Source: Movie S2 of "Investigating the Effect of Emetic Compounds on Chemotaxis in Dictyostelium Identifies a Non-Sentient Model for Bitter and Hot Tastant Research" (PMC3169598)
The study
The authors expose Dictyostelium discoideum cells to compounds that cause vomiting or taste aversion in animals. They film the cells migrating in a shallow chemoattractant gradient and measure speed, shape (aspect) and direction before and after each compound is added.

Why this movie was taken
It is the example recording for copper sulphate, a stomach irritant, at 5 mM. Ax2 strain cells, starved and pulsed with cAMP for 5 hours, are in a Dunn chamber with a gradient towards 5 µM cAMP; the direction towards cAMP is from bottom right to top left. Single panel, greyscale, no fluorescent marker described, 40x magnification. One image every 6 s for 15 min (150 frames): 5 min before addition, then 10 min after. A black screen flash marks addition, expected near frame 50. The caption mentions computer-generated cell outlines; none are evident in the first and last frames. No printed clock or scale bar is evident there either.

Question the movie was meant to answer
Does adding copper sulphate change the cells' speed, shape or direction of movement within 10 min, and if so, when?

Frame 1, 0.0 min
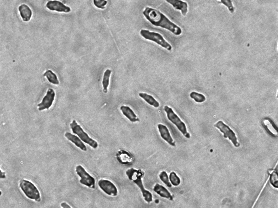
These are Dictyostelium amoebae that five hours of starvation and cAMP pulses have brought to aggregation competence, the stage at which they express cAMP receptors and chemotax strongly. In such cells, receptors known from other work to be spread around the surface read a slight difference in cAMP between the two ends. Ras and PI3K signalling then favours Arp2/3-driven actin protrusion at the up-gradient end, while myosin II contracts the rear and suppresses side pseudopods. The experiment asks whether 5 mM copper sulphate disrupts this machinery, which would appear as lost speed, elongation or direction.

Before copper, the population is already polarised. Most cells are elongated, and many lie along the gradient axis, several with a broader body toward the cAMP source and a narrow, knobbed end away from it that is probably the uropod. Polarity is uneven: a few cells are short and oval, and some lie off-axis. One large cell holds a big round vacuole, and a few highly refractile cells are probably rounded up or poorly attached. One of these has a thin neck to a rear lobe, perhaps a stretched tail, a late division or two touching cells. A single frame shows alignment, not migration, so speed and direction still need to be established as the baseline.

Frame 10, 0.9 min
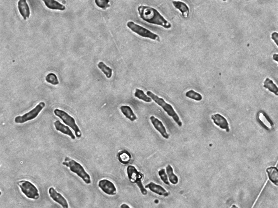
Before copper, the population is chemotaxing, so this interval sets the baseline. Many elongated cells advance toward the cAMP source, the faster ones by roughly half a body length, with their narrow knobbed ends trailing, which supports reading those ends as uropods. Movement comes from cycles that differ from cell to cell. One central cell pushes out a small frontal projection, then pours into a long, thin extension past its neighbour; another draws in its tail and shortens. This fits actin-driven protrusion at the front and myosin II contraction behind, though neither is visible here.

Steering is imperfect. One cell migrates across the gradient as a smooth rod, while another broadens at its up-gradient end, then swings onto the axis, probably as a new pseudopod wins. Several oval cells barely move, and one small cell rounds up, so later stalling or rounding must exceed this background. The necked cell draws in its rear lobe, favouring a stretched tail over late division.

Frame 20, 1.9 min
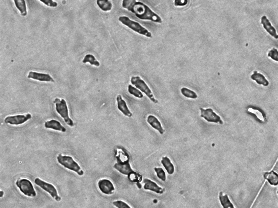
The amoebae are still chemotaxing without copper, and front and rear work out of step. The long central cell hauls in its tail faster than its front advances, shortening into a broad, lobed front with a tapering rear. Myosin II contraction and loss of rear adhesion probably drive this. Steering continues as competing protrusions: the two cells side by side near the rod-shaped off-axis cell diverge, and a small up-gradient cell splits its front and hooks one way before any clear winner appears.

Polarity loss can be brief. The small cell that had rounded up elongates again and crawls off obliquely, so isolated rounding after copper would not by itself mean damage. The elongated refractile cell bends and advances, and the round one sprouts irregular lobes, so both are probably living, loosely spread cells. The necked cell pushes a flat front up to the latter while its bright body stays put, suggesting that body is a separate object being crawled past. The plump oval cell nearby scarcely moves.

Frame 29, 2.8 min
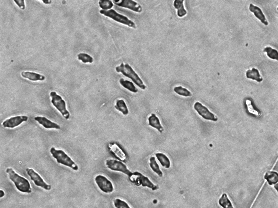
The population is still chemotaxing strongly without copper: the elongated cell nearest the upper right corner and the large vacuolate cell both move about half a body length or more up-gradient. The long central cell now advances at both ends, keeping its length behind a lobed front.

Polarity keeps being rebuilt. The plump cell at lower left stretches toward cAMP, and the small hooked cell becomes a compact oval after its competing protrusions. Below the central pair, one cell does the opposite: its front turns pale, then withdraws while the tail draws in, leaving it short and nearly stationary. That is probably a failed pseudopod, so brief stalling belongs to the baseline.

The refractile cell above the necked cell elongates along the gradient axis, while the necked cell's front turns away from it. The bright body again stays put as the neck stretches, and the cell behind crawls up to it. That favours a separate object, though an adherent rear remains possible; this contact alone does not demonstrate streaming.

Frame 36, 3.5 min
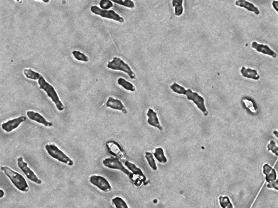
The amoebae are still chemotaxing before copper, and two faster cells now catch up with slower neighbours ahead. Near the off-axis rod, one cell lengthens smoothly until its front meets the rear of a pale oval cell that has drawn in its tail without advancing its front. To the right of centre, a second cell pushes out a narrow front, bends, and meets the tail of the small cell ahead. In streaming cells, cAMP released toward the rear and adhesion proteins favour such head-to-tail pairing. Here, different speeds along a shared path may suffice, so streaming is only a possibility.

The stalled cell below the central pair spreads a new pale front, then reveals a narrow tail as it elongates, so its pause was reversible. The long central cell broadens its front while shortening its rear.

The cell behind the necked cell crawls alongside it and past the almost fixed bright body, strengthening the view that this is a separate object, though the necked cell's tail still reaches it.

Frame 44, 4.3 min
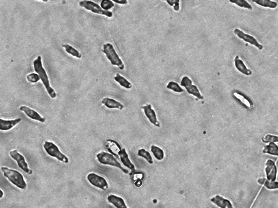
The amoebae are still chemotaxing before copper, and both catching-up cells pass their neighbours instead of following them. The long cell on the left slides its front past the pale oval cell and lengthens beyond it, while the oval cell shortens, barely moves and ends against its flank. In the other pair, the follower loses contact at its original front, pushes out a new pseudopod to one side and comes nearly alongside. Contact probably favoured sideways protrusion while the cAMP gradient kept both cells heading up-gradient; this weakens the streaming reading.

The long central cell resolves its lobed front into one smooth leading end and advances as a rod, suggesting that one protrusion won. The upper-right cell elongates as it advances.

The necked cell's tail is now clear of the bright body, which stays behind as the neighbouring cell also moves on. This strongly supports a separate object rather than a stretched rear or late division.

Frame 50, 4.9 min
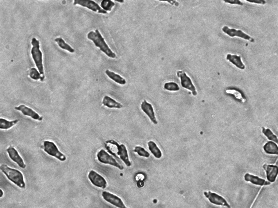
The amoebae are still chemotaxing strongly just before the expected addition, with no flash yet, so the baseline ends with migration intact and uneven. The long cell on the left completes its pass: its front advances and its knobbed tail slides beside the nearly stationary oval cell, both ends moving at a similar rate. Contact has not held them together head to tail.

In the other catching-up pair, the follower's new side pseudopod rounds, broadens, then narrows into a leading front, and the cell separates from its neighbour, which shortens to an oval. The broad cell above the central group pushes out several small lobes and lengthens behind a split front, probably as competing actin protrusions.

The necked cell and its neighbour draw in their tails while their fronts barely advance beside the refractile cell, perhaps obstructed by it. The bright body remains behind, now isolated, as expected of a separate object.

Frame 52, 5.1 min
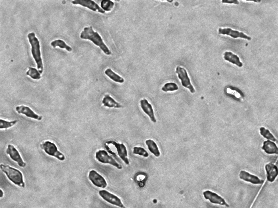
The amoebae have just received copper: the single black frame at 5.0 min, skipped here, is the addition flash, and six seconds later they are still polarised and moving up-gradient. The long cell on the left advances front and tail together, and the broad cell above the central group spreads its split front into a ragged fan while its rear narrows and follows. The small cell between them flattens and hooks its front, and the oval cell being passed sprouts short pointed lobes. Actin protrusion and rear retraction therefore continue, with no general rounding or arrest.

Some fronts look different: the cell at lower left becomes bulb-shaped with a narrow tail, and another nearby blunts its tip. Similar changes occurred in the baseline, so neither can be assigned to copper. Copper must probably still diffuse onto the bridge, so early persistence is not evidence of tolerance. Across the flash the cells move about as far as in other 12 s steps just before it, so the addition itself neither stops nor speeds them and there was probably no long pause in filming.

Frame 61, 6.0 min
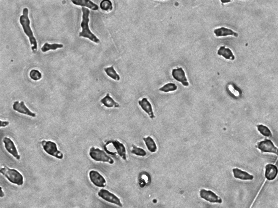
The amoebae slow sharply in the first minute after the addition: between 5.1 and 6.0 min their median speed is about 0.2 body length per minute, half the rate before copper, and the drop is already visible within about 20-30 s. Many shorten and barely advance, while the fastest still migrate. The upper-right cell and the larger cell of the pair right of centre pull in their rears behind short, blunt bodies, and several others sprout small pointed projections that stay short. Probably actin still drives protrusion, but new pseudopods do not grow into a leading front. Baseline cells also stalled and made lobes; what is new is how many do so at once. So quick an onset could be copper, or a reaction to flow or to a disturbed cAMP gradient.

The machinery still works elsewhere. The long left cell advances about half a body length, and the broad cell turns one lobe of its split front into a narrow extension that reaches the cell ahead, leaving the other lobe as a side knob. The small hooked cell swings across the gradient.

The oval cell that was passed withdraws its lobes and becomes smoothly round, and the cell against the fibre also rounds. Baseline rounding proved reversible, so recovery is the test of damage.

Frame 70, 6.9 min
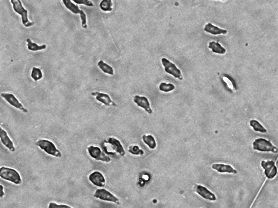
The amoebae are regaining leading fronts rather than declining further, which weakens the earlier reading of a copper effect at about one minute. In the larger cell of the central pair, several short points compete until one grows out; the cell then elongates and advances up-gradient. The pointed cell to its left likewise extends one thin front, and the cell against the fibre, rounded a minute ago, pushes out a broad lobe. Actin protrusion and the choice of a single front therefore still work, and that rounding was reversible.

Steering persists too: the hooked cell crawls across the gradient, then turns a new front toward cAMP. The broad cell absorbs its side knob and pulls its tail up behind the chosen front.

Recovery is uneven. The smaller cell of the pair stays put and shortens, the smooth round cell sprouts only small points, and a small cell near the lower centre gains a ring-like profile, perhaps a vacuole. Copper may be slowing some cells, but the response is not a uniform arrest.

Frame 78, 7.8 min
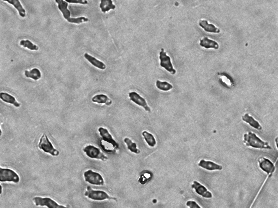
Nearly three minutes after the probable addition, the amoebae still choose fronts and move toward cAMP, so copper has not abolished polarity or steering. The small cell with the ring-like profile loses the ring, elongates and crawls forward. The ring was therefore transient, perhaps a macropinocytic cup or vacuole, and not lasting damage. The cell left of centre narrows into a rod and advances more than half a body length, while the smooth round cell finally pushes out one blunt front.

Elsewhere, protrusion does not become movement. The cell with the thin front re-extends and then withdraws it, ending as a short oval, and another spreads an angular, pale front while its rear hardly follows. The cell on the fibre draws its broad lobe back in and becomes compact again. Actin is probably still assembling, but fronts are less often stabilised and coupled to rear retraction. Because the baseline had similar failures, a partial slowing by copper is possible but unproven.

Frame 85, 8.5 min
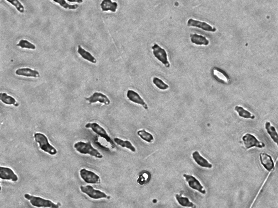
Three and a half minutes after the probable addition, the amoebae still migrate toward cAMP, and several stalled cells turn protrusions into stable fronts. The smooth round cell extends its blunt front into a long rod, although its tail lags. The cell with the angular, pale front consolidates it into a rounded lobe that the dense cell body fills. The upper of the paired cells at upper right lengthens, while the rod left of centre advances front and tail together. Weak front-rear coupling was therefore temporary in at least some cells, which weakens the case for copper slowing.

Failures remain. The thin-front cell compacts, then throws out a ragged projection while its tail hardly moves. Nearby, another draws in both flank and tail and becomes a short oval. The small cell between this oval and the refractile cell swings its front sideways and stretches until it meets the group ahead. That could reflect local cAMP or simple contact, so streaming is unproven.

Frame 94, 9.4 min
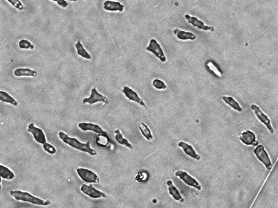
Nearly four and a half minutes after the addition, the amoebae are slowing again, unevenly: their median speed is about 0.2 body length per minute, roughly half the pre-copper rate, although the cells that still travel head toward cAMP. Several cells on the down-gradient side advance half a body length or more with the tail following, and the upper-right pair touch, then separate, as the lower cell moves ahead. The cell on the fibre sends a tapered front to its neighbour's rear and elongates, its second recovery from a compact shape, though its tail stays at the fibre.

That neighbour does the reverse: its ragged front disappears and its body becomes nearly spherical, keeping a knobbed tail. Cortical contraction has probably overtaken protrusion. The thin-front cell grows two competing points without advancing.

At lower left, one cell moves forward while its rear lobe lags behind a tightening neck. This could be a stuck, constricted uropod or a late division; separation would distinguish them. Speed falls while most cells stay elongated, so travel is being lost before shape; whether copper is the cause remains unproven.

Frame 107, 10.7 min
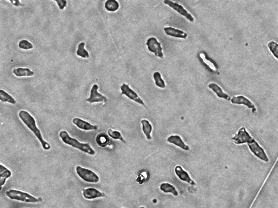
Between about 4.5 and 6 minutes after the addition, the difference among the amoebae becomes partly regional. Cells in the half nearer the cAMP source barely advance, at about 0.1 body length per minute, and several shorten; one at the top becomes round, and the three-pointed cell stays put. Farther down-gradient, many cells still migrate about three times faster, and the leading top-right cell lengthens as it advances. Copper arriving first from the source side could produce this. Before copper the cells nearer the source moved at least as fast as the rest, so a pre-existing difference is unlikely, and receptor saturation there would have to have developed since.

Cortical rounding remains reversible: the near-spherical cell beside the fibre re-spreads into a ragged, angular fan. The cell behind sprouts competing points, selects one front, pulls clear of the fibre and meets its tail. The upper-right pair also joins head to tail, so streaming is possible again, although earlier contacts did not last.

The necked cell's front runs ahead while its rear knob scarcely moves and the constriction opens into a long tail without separating. That favours a stuck uropod over division.

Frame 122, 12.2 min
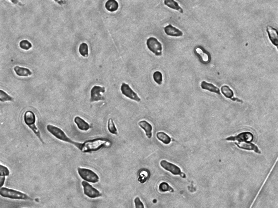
About six to seven minutes after the addition, most of the amoebae have nearly stopped travelling, at a median of about 0.1 body length per minute or a third of the pre-copper rate, and more are now losing spread, elongated polarity, making a copper effect more plausible. The necked cell's front stops and its body becomes a rounded bulb with a threadlike tail, without dividing, which supports a stuck uropod. The rear cell of the upper-right pair and the ragged cell near the fibre also round, and halos suggest that some bodies lift off the substrate. Cortical contraction and weakened adhesion are likely causes. A sudden cAMP rise can cause brief rounding in such cells, but these changes are staggered.

Near the cAMP source, several cells stay compact, and the top-right rod draws in its tail with little frontal advance.

Motility is not abolished. A lower-central cell lifts its front, then re-extends and advances. The refractile sphere repeatedly bulges and rounds before spreading onto its neighbour's tail, while that neighbour stretches forward, so actin protrusion and attachment still work in some cells.

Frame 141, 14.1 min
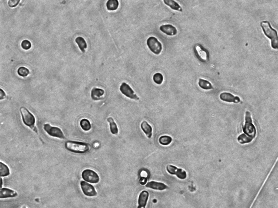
Seven to nine minutes after the addition, the amoebae change shape but rarely travel, the strongest evidence so far for a copper effect: median speed is under 0.1 body length per minute, about a fifth of the pre-copper rate, and net progress up the gradient has almost vanished. Stalling is now also common away from the cAMP source: tails are drawn in without matching frontal advance, and several cells become smooth ovals or spheres. Contraction probably outlasts productive protrusion and adhesion, although disturbance of the gradient during addition could contribute.

Actin still works, but its output is poorly coordinated. The lower-central cell stretches, shifts cytoplasm into a swelling rear knob, compacts, then becomes waisted again; its return to one oval body argues against division. Near the fibre, one cell swings over its neighbour and pushes a projection across the gradient. The large refractile cell thins its tail until it breaks free of a small bright body that has sat in the same place for several minutes, probably an adherent object or stuck tail end that held it.

Damage is not uniform. The rear cell of the upper-right pair pivots about its tethered tail, then re-elongates; the bulb-shaped cell also re-extends, while the outer part of its threadlike tail detaches and stays on the substrate like a retraction fibre. Two lower-central cells still advance.

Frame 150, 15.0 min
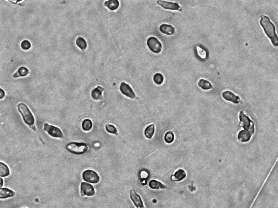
Nine to ten minutes after the addition, most of the amoebae hold their place as short ovals or spheres, so the late loss of speed and elongation persists to the end of the recording. Contraction can be fast: the waisted cell collapses into one compact body within about 12 s, confirming that it was not dividing. It then pushes out a small, clear, rounded projection across the gradient that enlarges without moving the cell. This may be a pressure-driven bleb, though an actin-filled pseudopod cannot be excluded. At far left, a round cell grows a pointed projection, also without travelling.

Polarity survives in a minority. The bulb-shaped cell shortens its remaining tail and advances, leaving the detached thread of its old tail on the substrate; a lower-central cell swings its front forward, and the top-right cell smooths its waist and elongates.

Copper therefore plausibly causes a late, uneven slowing that began about four minutes after the addition, followed by rounding from about seven minutes, without abolishing protrusion. Steering can no longer be judged for the population: net progress up-gradient is close to zero, and most remaining displacement is bodies swinging or changing shape in place. Without a control addition, handling or a disturbed gradient remains possible.

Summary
Starved, cAMP-pulsed Dictyostelium amoebae sense a cAMP difference along their length. Known signalling then favours actin protrusion at the up-gradient end and myosin II contraction at the rear, though no molecule is labelled here. From 0 to 4.9 min most cells were elongated and moved toward cAMP at about 0.4 body length per minute, with competing pseudopods, brief stalls and reversible rounding. Copper was added at 5.0 min, marked by a single black frame. Within the next minute median speed halved, many cells shortened together and grew short points that did not become leading fronts. Most regained fronts and much of their speed by 7–8.5 min. From about 8.5–9.4 min speed fell again to about half, first in the half of the field nearer the cAMP source, while cells stayed elongated. It reached a third of the baseline by 10.7–12.2 min and a fifth from 12.2 min, when rounding and loss of spread shape became widespread. By 15 min most cells were nearly stationary ovals or spheres. Contraction and reduced adhesion had probably outweighed productive protrusion, although a minority still extended fronts and crawled.

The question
The movie answers yes for speed and shape. Speed falls twice: briefly within the first minute after addition, then lastingly from about 3.5–4.5 min after it, to roughly a fifth of baseline by 7 min. Shape follows later: cells stay about 2.2 times as long as wide or more until about 12 min, then drop to about 1.6. Comparing 3.5 or 9.4 min with 15.0 min shows this. Direction is kept while cells still travel: over nine-tenths of larger steps before copper, and nearly as many until about 12 min, point toward cAMP. Afterwards only about half do, but most of these are bodies swinging in place, so this shows lost progress more than turning away. These are automatic tracks of isolated cells, without a scale bar. In the paper's other available movie, a chemotaxis recording with no addition flash, cells keep their speed for 15 min, so filming alone does not arrest them; without a buffer-only addition, handling cannot be separated from copper.

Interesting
First, the response seems to have two phases: slowing within a minute, recovery by 7–8.5 min, then lasting slowing followed by rounding. The early phase could be a cringe-like reaction to a disturbed cAMP gradient or flow, the later one copper toxicity. Growing Dictyostelium tolerates copper 200-fold above standard medium by extruding it, but 1,000-fold stops growth (PMC5770829); 5 mM may overwhelm this. Copper ions are also reported to sever actin filaments (cited in PMC12390135). Confidence is moderate for the timing, low for the causes. Buffer-only additions, a tracer dye and different copper doses would separate them.

Second, late slowing starts near the cAMP source, although cells there were at least as fast before copper, and speed is lost before shape. Copper may enter from that side. Confidence is moderate for the pattern, low for why. Adding copper to the opposite well would test this.

Third, a stalled cell at 15.0 min bears a clear, rounded projection, possibly a bleb, suggesting that contractile pressure persists when crawling fails. Dictyostelium usually prefers pseudopods under buffer, and blebs are driven by myosin II (PMC7007555). Confidence is low. Imaging labelled F-actin and myosin II would test whether the membrane detaches from the cortex.

